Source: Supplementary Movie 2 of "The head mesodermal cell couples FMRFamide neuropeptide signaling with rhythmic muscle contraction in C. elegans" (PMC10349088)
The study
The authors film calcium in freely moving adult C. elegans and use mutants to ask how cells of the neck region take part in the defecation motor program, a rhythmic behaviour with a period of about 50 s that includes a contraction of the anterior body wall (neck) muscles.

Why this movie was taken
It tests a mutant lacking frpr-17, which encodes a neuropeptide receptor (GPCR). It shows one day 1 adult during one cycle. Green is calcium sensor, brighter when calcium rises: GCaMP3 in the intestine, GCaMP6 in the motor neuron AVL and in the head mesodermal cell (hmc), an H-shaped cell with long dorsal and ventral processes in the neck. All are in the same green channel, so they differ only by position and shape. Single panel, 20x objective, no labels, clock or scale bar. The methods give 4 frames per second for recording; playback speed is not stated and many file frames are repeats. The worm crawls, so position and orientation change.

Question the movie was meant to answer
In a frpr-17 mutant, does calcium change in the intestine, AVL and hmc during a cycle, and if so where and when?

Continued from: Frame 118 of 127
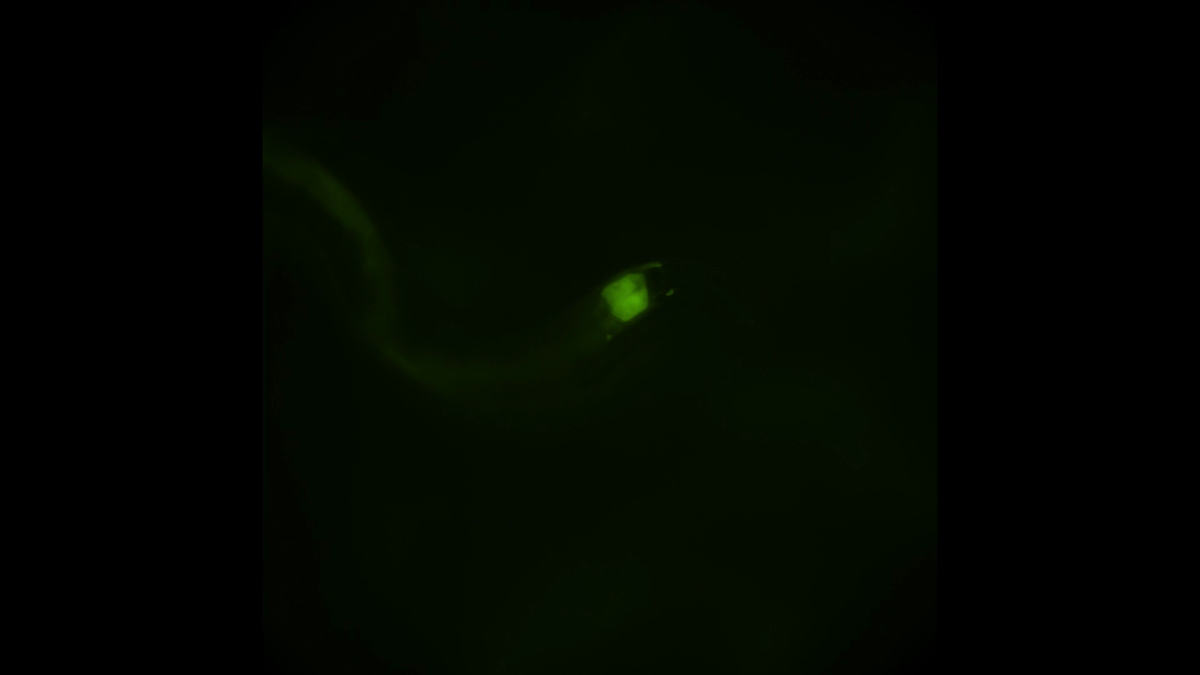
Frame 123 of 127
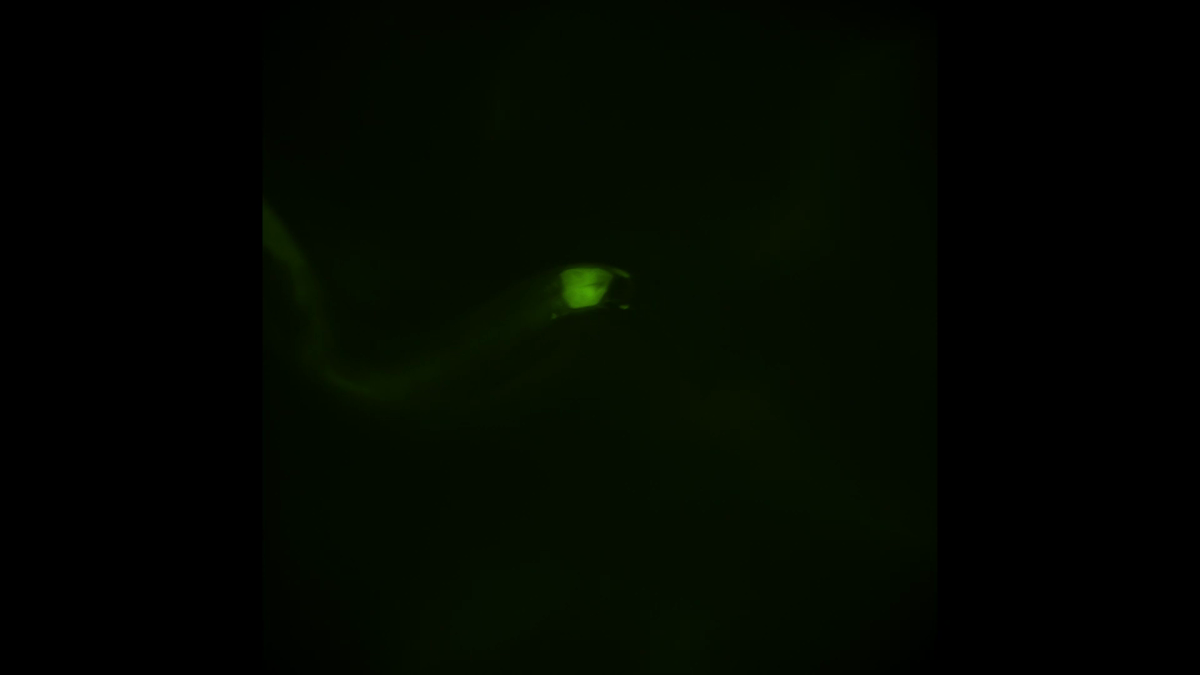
The worm stays between defecation cycles and keeps turning its head ventrally. The first intestinal ring, the probable AVL body, the possible hmc process and a small spot just behind the ring on AVL's side all rotate together by a similar angle. AVL keeps almost the same distance from the ring and the hmc tip comes only marginally closer, so the neck is turning as a unit, not contracting. The body also shifts tailward, the midbody bend more than the ring, and the stretch between them straightens. Body-wall muscles relaxing that bend would do this, although stage movement or slippage can add to the shift.

GCaMP in the ring stays level and the dim gut behind it shows no new wave. The hmc candidate looks shorter and more separate from the ring and AVL flatter, probably because the tissue turned; neither brightens. With the gut reset and no late H-shaped flash, the film continues to support a missed hmc response downstream of the intestinal wave.

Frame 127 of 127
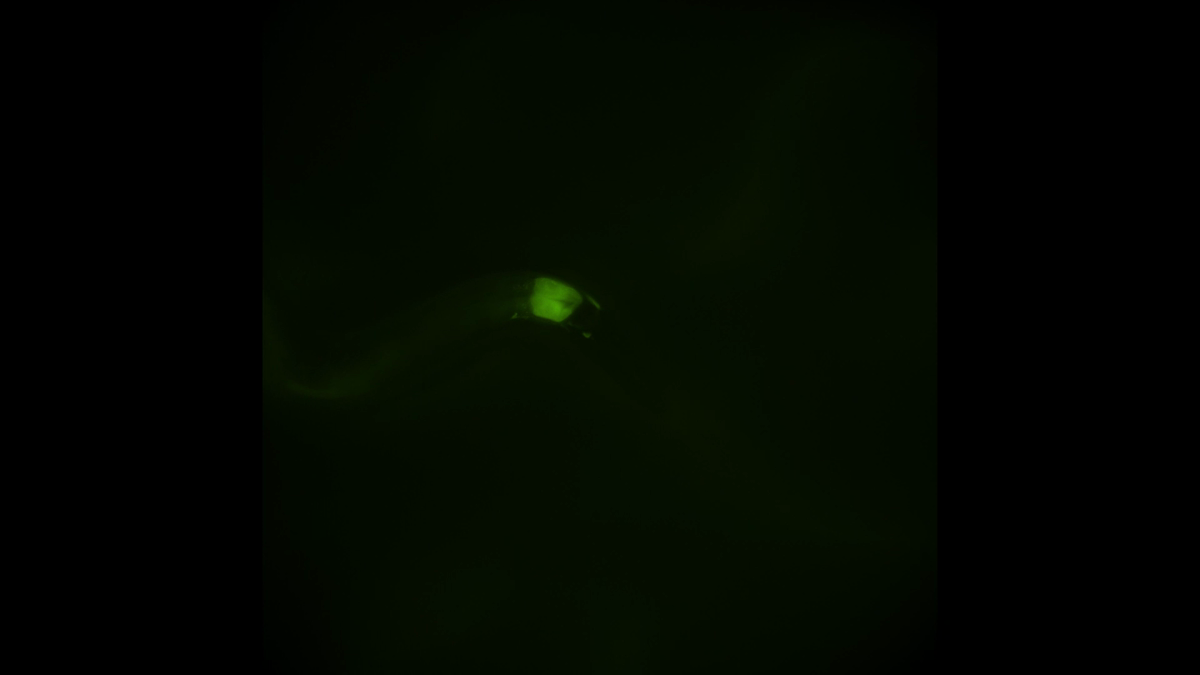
The worm ends the film between defecation cycles, still turning its head ventrally. The first intestinal ring, probable AVL body, possible hmc process and spot behind the ring rotate together. AVL moves slightly away from the ring and the hmc tip slightly closer, so the neck bends or rolls without contracting. The midbody bend again shifts tailward more than the ring. A bend travelling back along the body usually drives forward crawling, so the apparent backing I noted earlier may partly be forward crawling followed by a moving stage.

GCaMP in the ring stays level and no new wave enters the visible gut. The hmc candidate separates from the ring and threads near AVL look crisper, probably from rolling or focus, since neither cell clearly brightens.

Over this cycle, the intestine fired without FRPR-17 and so did AVL, whose cell body and axon lit up together, while hmc stayed dark and the authors scored no neck contraction. That places FRPR-17 between AVL and hmc. Receptors on hmc itself are reported to answer peptides with calcium rises (PMC12377808), so hmc is the likely site, though one animal cannot show which cell needs it.

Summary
The defecation program links a gut calcium clock to muscles. In wild type, intestinal calcium triggers NLP-40 release, which activates AVL; hmc then excites the neck muscles through gap junctions. No clock is shown, so times are frame numbers; seconds assume that each fresh image is one quarter-second recording.

In this frpr-17 mutant, the first intestinal ring glowed steadily while the gut behind it stayed dim (frames 19–34). The authors' intestinal label appears at frame 35, and the visible gut clearly brightens by frame 42. The midbody peaked near frame 46, the rearmost visible gut near 49–51, and the ring was largely saturated from about 51 to 67. The strip behind the ring rose and faded first, and the gut behind the ring was back to its starting level by about frame 76. The ring fell until about frame 100. This view therefore does not show a forward-moving wave.

AVL stayed at rest until frame 69, began to rise at 71 and jumped by 73, with its axon, about 3.5 s after the clear gut rise. The label comes slightly early, at frame 67. hmc never flashed. The worm kept bending its neck, and no second wave appeared by frame 127.

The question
The movie answers yes for intestine and AVL, and no for hmc. Intestinal calcium rises without FRPR-17 (frames 42–51) and recovers (frames 58–100). The probable AVL cell body brightens about fourfold at frames 71–76, holds to about 82, then decays. Refocusing does not explain this, since the hmc candidate stays at its resting level. In the authors' wild-type film the hmc outline flashes to saturation at this step; here nothing comparable happens, although glare could hide a weak signal near the ring. The defect therefore lies between AVL and hmc activation. The authors score no neck contraction. I saw the ventral side of the neck shorten by about a quarter at frames 71–82 and the dorsal side follow at 82–89, without a tailward jerk of the ring. That looks like bending or rolling, but a weak contraction cannot be excluded. One animal and one cycle cannot show which cell needs FRPR-17.

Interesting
First, the anterior ring is about a third dimmer after the wave (frames 107–127) than before it (frames 19–37), while the gut behind it returns close to its starting level. Bleaching alone is therefore unlikely, and the early glow may include raised calcium; tilt or focus could contribute. The wild-type film shows a similar or larger drop, so losing FRPR-17 does not cause it. Ratiometric imaging over several cycles would test this.

Second, the gut just behind the ring gains less, about twofold against three- to fourfold further back, and rises and falls earlier (frames 40–64). Other studies describe a posterior-to-anterior wave (PMC4657007), yet the wild-type film shows the same front-first order. Segments may differ in calcium release or clearance, but ring glare, sensor level and depth are alternatives. Faster confocal imaging of the whole gut with a calcium-insensitive reference protein would separate these.

Third, the probable AVL body stays about two to three times above its resting contrast to the end (frames 91–127), although AVL's electrical spike lasts only about 0.4 s in other work (PMC9120479). Slow calcium clearance or slow sensor decay could explain this, and better focus may add a little. Imaging AVL with a reference marker and no intestinal sensor, in wild type and mutant, would test whether the response is prolonged.

